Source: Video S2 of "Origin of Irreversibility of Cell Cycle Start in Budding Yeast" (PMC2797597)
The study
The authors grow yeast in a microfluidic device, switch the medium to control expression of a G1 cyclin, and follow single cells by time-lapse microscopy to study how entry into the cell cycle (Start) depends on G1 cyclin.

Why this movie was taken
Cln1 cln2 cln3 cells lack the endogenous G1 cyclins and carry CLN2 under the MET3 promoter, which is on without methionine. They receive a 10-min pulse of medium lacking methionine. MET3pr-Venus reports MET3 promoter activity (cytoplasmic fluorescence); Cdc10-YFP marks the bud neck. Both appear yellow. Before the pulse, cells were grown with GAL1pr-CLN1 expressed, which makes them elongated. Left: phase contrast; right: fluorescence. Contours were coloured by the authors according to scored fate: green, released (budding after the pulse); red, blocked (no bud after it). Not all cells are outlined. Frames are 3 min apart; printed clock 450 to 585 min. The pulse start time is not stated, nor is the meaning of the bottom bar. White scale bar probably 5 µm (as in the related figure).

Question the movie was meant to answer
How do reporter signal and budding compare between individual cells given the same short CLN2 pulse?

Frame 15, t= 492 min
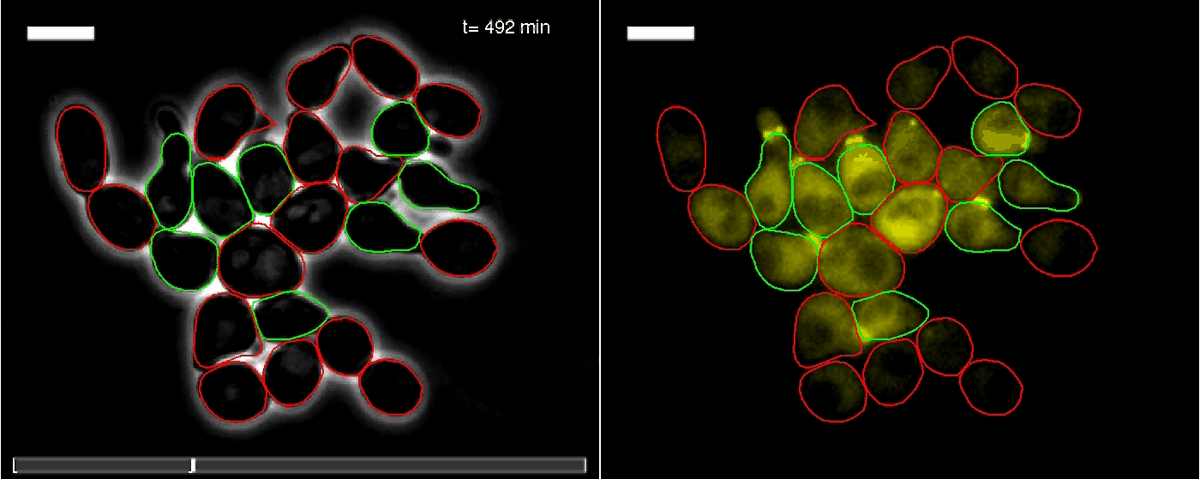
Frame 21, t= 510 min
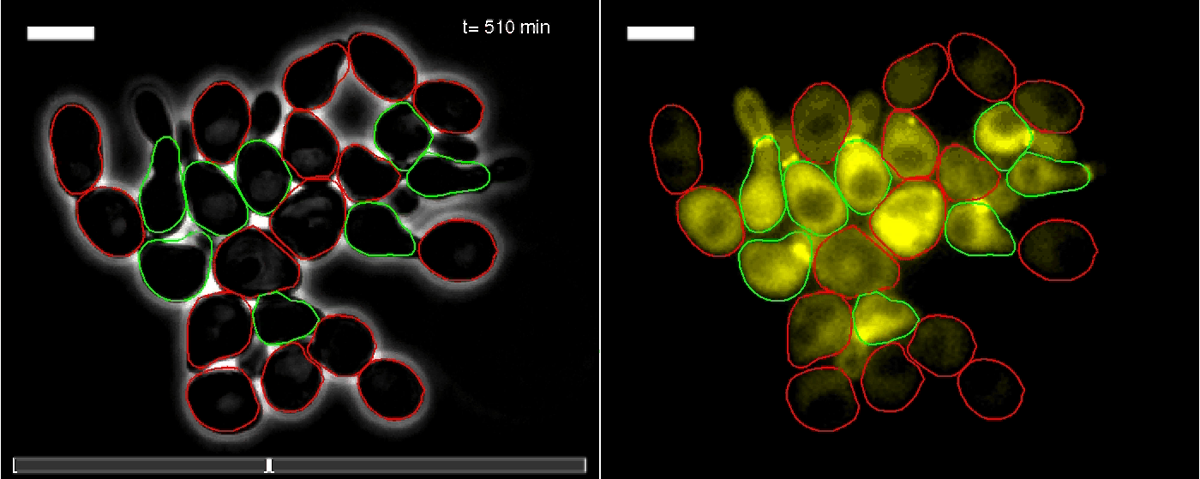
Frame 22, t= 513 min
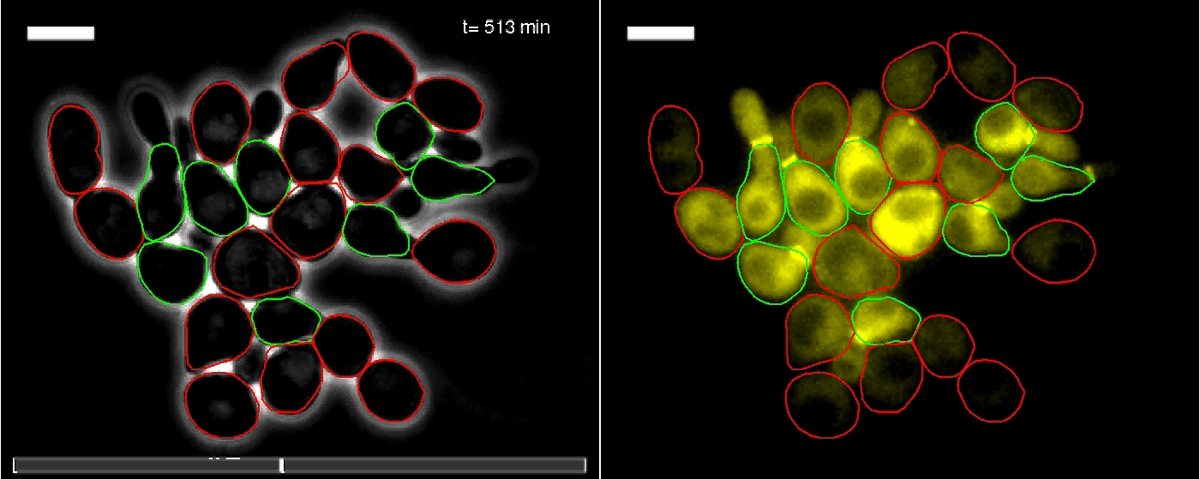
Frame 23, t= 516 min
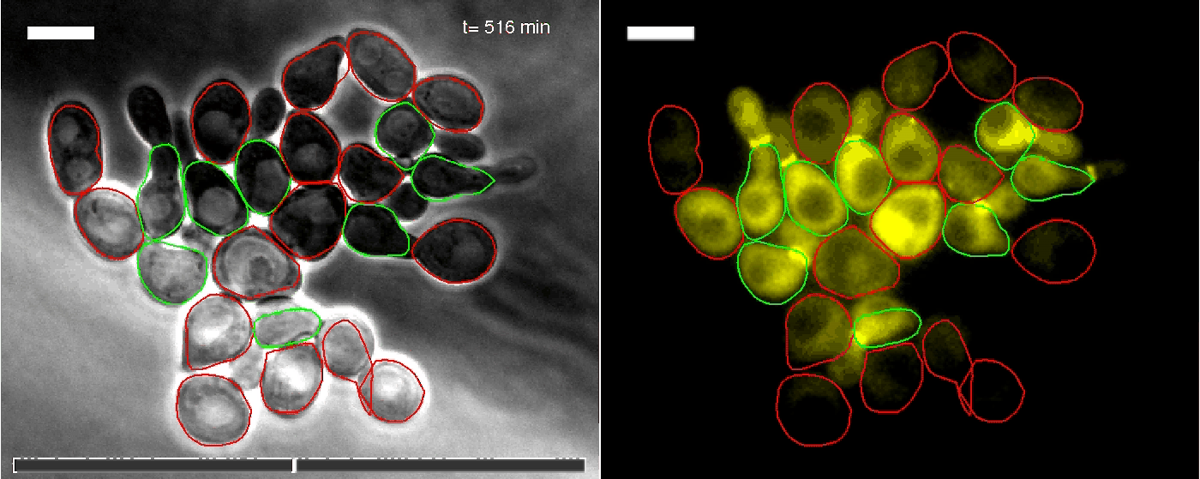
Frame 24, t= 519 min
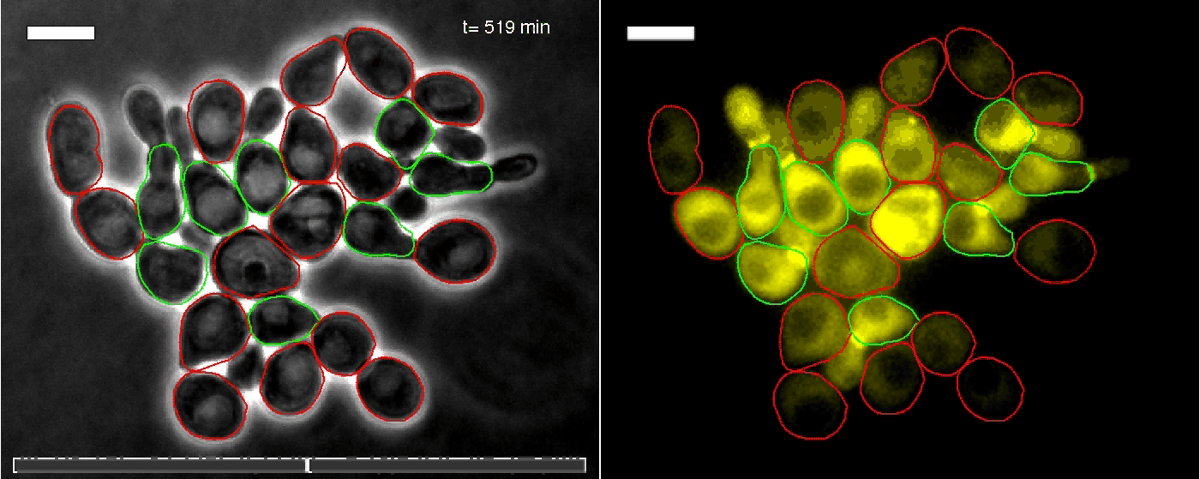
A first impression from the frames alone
The highest MET3 promoter output in the colony does not trigger Start. Frames: Venus rises in this cell as early as in released cells, becomes the strongest of all by 492 min and stays so to 585 min, with no bud or septin ring seen. Dimmer cells, including the right-hand tapered one, bud. Known: Start depends on Cln-Cdc28 activity against Whi5, and Venus reports the promoter, not Cln2 protein. Inference: the block lies downstream of the promoter (Cln2 translation or stability, Whi5 dose, Cdc28 inhibition, or the two MET3 promoter copies firing unequally). The display saturates here, so a faint septin ring could be masked.

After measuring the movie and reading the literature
A cell with strong cyclin-promoter signal stays unbudded
After a brief pulse meant to start cell division, 1 of 16 unbudded yeast cells in this colony had switched on the cyclin's promoter as strongly as the strongest of 8 cells that budded; the paper already plots such exceptions, and the cause was not tested.

What cannot be tested comes first. Cln2 protein, the CLN2 copy of the promoter and Whi5 are invisible in this strain, so why the cell stays blocked is open. No other movie opened carries the MET3 reporter.

What is seen: yeast without G1 cyclins received a 10-minute CLN2 pulse, with Venus on a second copy of the same promoter. Of 24 outlined cells, 8 budded and 16 did not. One unbudded cell is the brightest in all 33 frames from 480 min in which I could measure it. No bud appears in phase. No septin ring forms at its edge before heavy saturation, but that test is weak: its peak of 80 is just under the lowest budding cell at 86, and five other unbudded cells score higher, in part from neighbours' rings.

'Highest promoter output' is really a tie. With each cell's own starting level subtracted, it ranks first or second of 24 in four time windows and exceeds 6 to 8 of the 8 released cells. Its later lead is partly retention: 7 of 8 released cells dim between about 510 and 540 min, while it keeps its Venus. It is not alone: one more blocked cell is in the released range in every window, another in one window.

The paper already plots such cells. Fig 3B draws two red traces in the green band, and Fig 3C shows blocked cells at released-like rates. Two copies of this promoter disagree within a cell (intrinsic noise 0.17; co-expression claimed in more than 80% of cells). I favour ordinary noise around a graded threshold (about 0.7). A specific block downstream of the promoter is possible (about 0.15) but not shown.

One check went against me. My conversion puts this cell near 4.9 A.U./min, where budding is about even odds. The same conversion puts the colony mean at 2.0, against about 4.2 in Fig S3. Either this colony is weak or the panels differ in units; in the latter case the cell had perhaps an 80-95% chance of budding, and its failure is rarer.

A side inference: the cell is outlined in Fig 3A, yet I find no matching red trace in Fig 3B. This rests on a low-resolution figure read by eye, with pairings chosen afterwards, and no reason should be assumed.

Nearest opened work is the source itself; PMC2194624 uses the same trigger with longer pulses that release all cells. Little is new beyond one cell's rank. Whi5 plus two MET3 reporters in one cell would decide.

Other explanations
1. A specific block downstream of the promoter (high Whi5, Cdc28 inhibition, polarity failure). FOR: strong reporter, rank 1-2 of 24. AGAINST: nothing here separates it from unequal copies or ordinary noise. About 0.15 as the dominant cause. UNTESTED.
2. Hidden bud or ring. FOR: the cell is enclosed on most sides, later frames clip, and the ring test is weak (80 against a released minimum of 86). AGAINST: no step in the edge signal, no bud in phase to 585 min, no sustained Venus loss (unlike 7 of 8 released cells), authors score it red. About 0.1.
3. Thickness, autofluorescence or bleed. FOR: high baseline (74). AGAINST: the rise survives subtraction; the large blocked neighbour has baseline 67 but slope 0.82. Thickness could still inflate its slope, since no volume correction was possible. About 0.05 as sole cause.
4. Late brightness is retention. Accepted for the late lead, but it cannot explain the early tie.

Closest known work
PMC2797597 (source, passages read): nearest. Same colony; bright blocked cells are plotted in Fig 3B and 3C within a Hill curve (n = 4.8). Left as new: only the rank of this one cell and the apparent absence of its trace.
PMC2194624 (opened): same device and cln1,2,3 MET3-CLN2 trigger; 20-min pulses release all cells; MET3pr rate varies about 25%. Differs: longer pulse, no per-cell comparison of reporter and failure to bud in the passages read.
PMC4378612 (opened): Start by time-integrated Cln3 activity on Whi5, threshold set by Whi5 concentration; differs in cyclin and intact feedback.
PMC4016136, PMC13721752: seen in search only, not opened.

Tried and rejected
Bleed-through or thickness as whole cause: argued against by subtracted slopes. Sole-outlier claim: rejected. Ring test: no ring found, but too contaminated to be decisive. Unit conversion to Fig 3C: failed against Fig S3, so P(bud) for this cell is left open. Matching it to a red trace in Fig 3B: failed. S1 and S3 as replicates: no MET3 reporter. Fate labels of the first segmentation were faulty and discarded. Steps at 453 and 516-519 min are shared by most cells and treated as imaging artefacts. My earlier wording that all released cells lie at or below this rate was wrong: 6-8 of 8, by window.

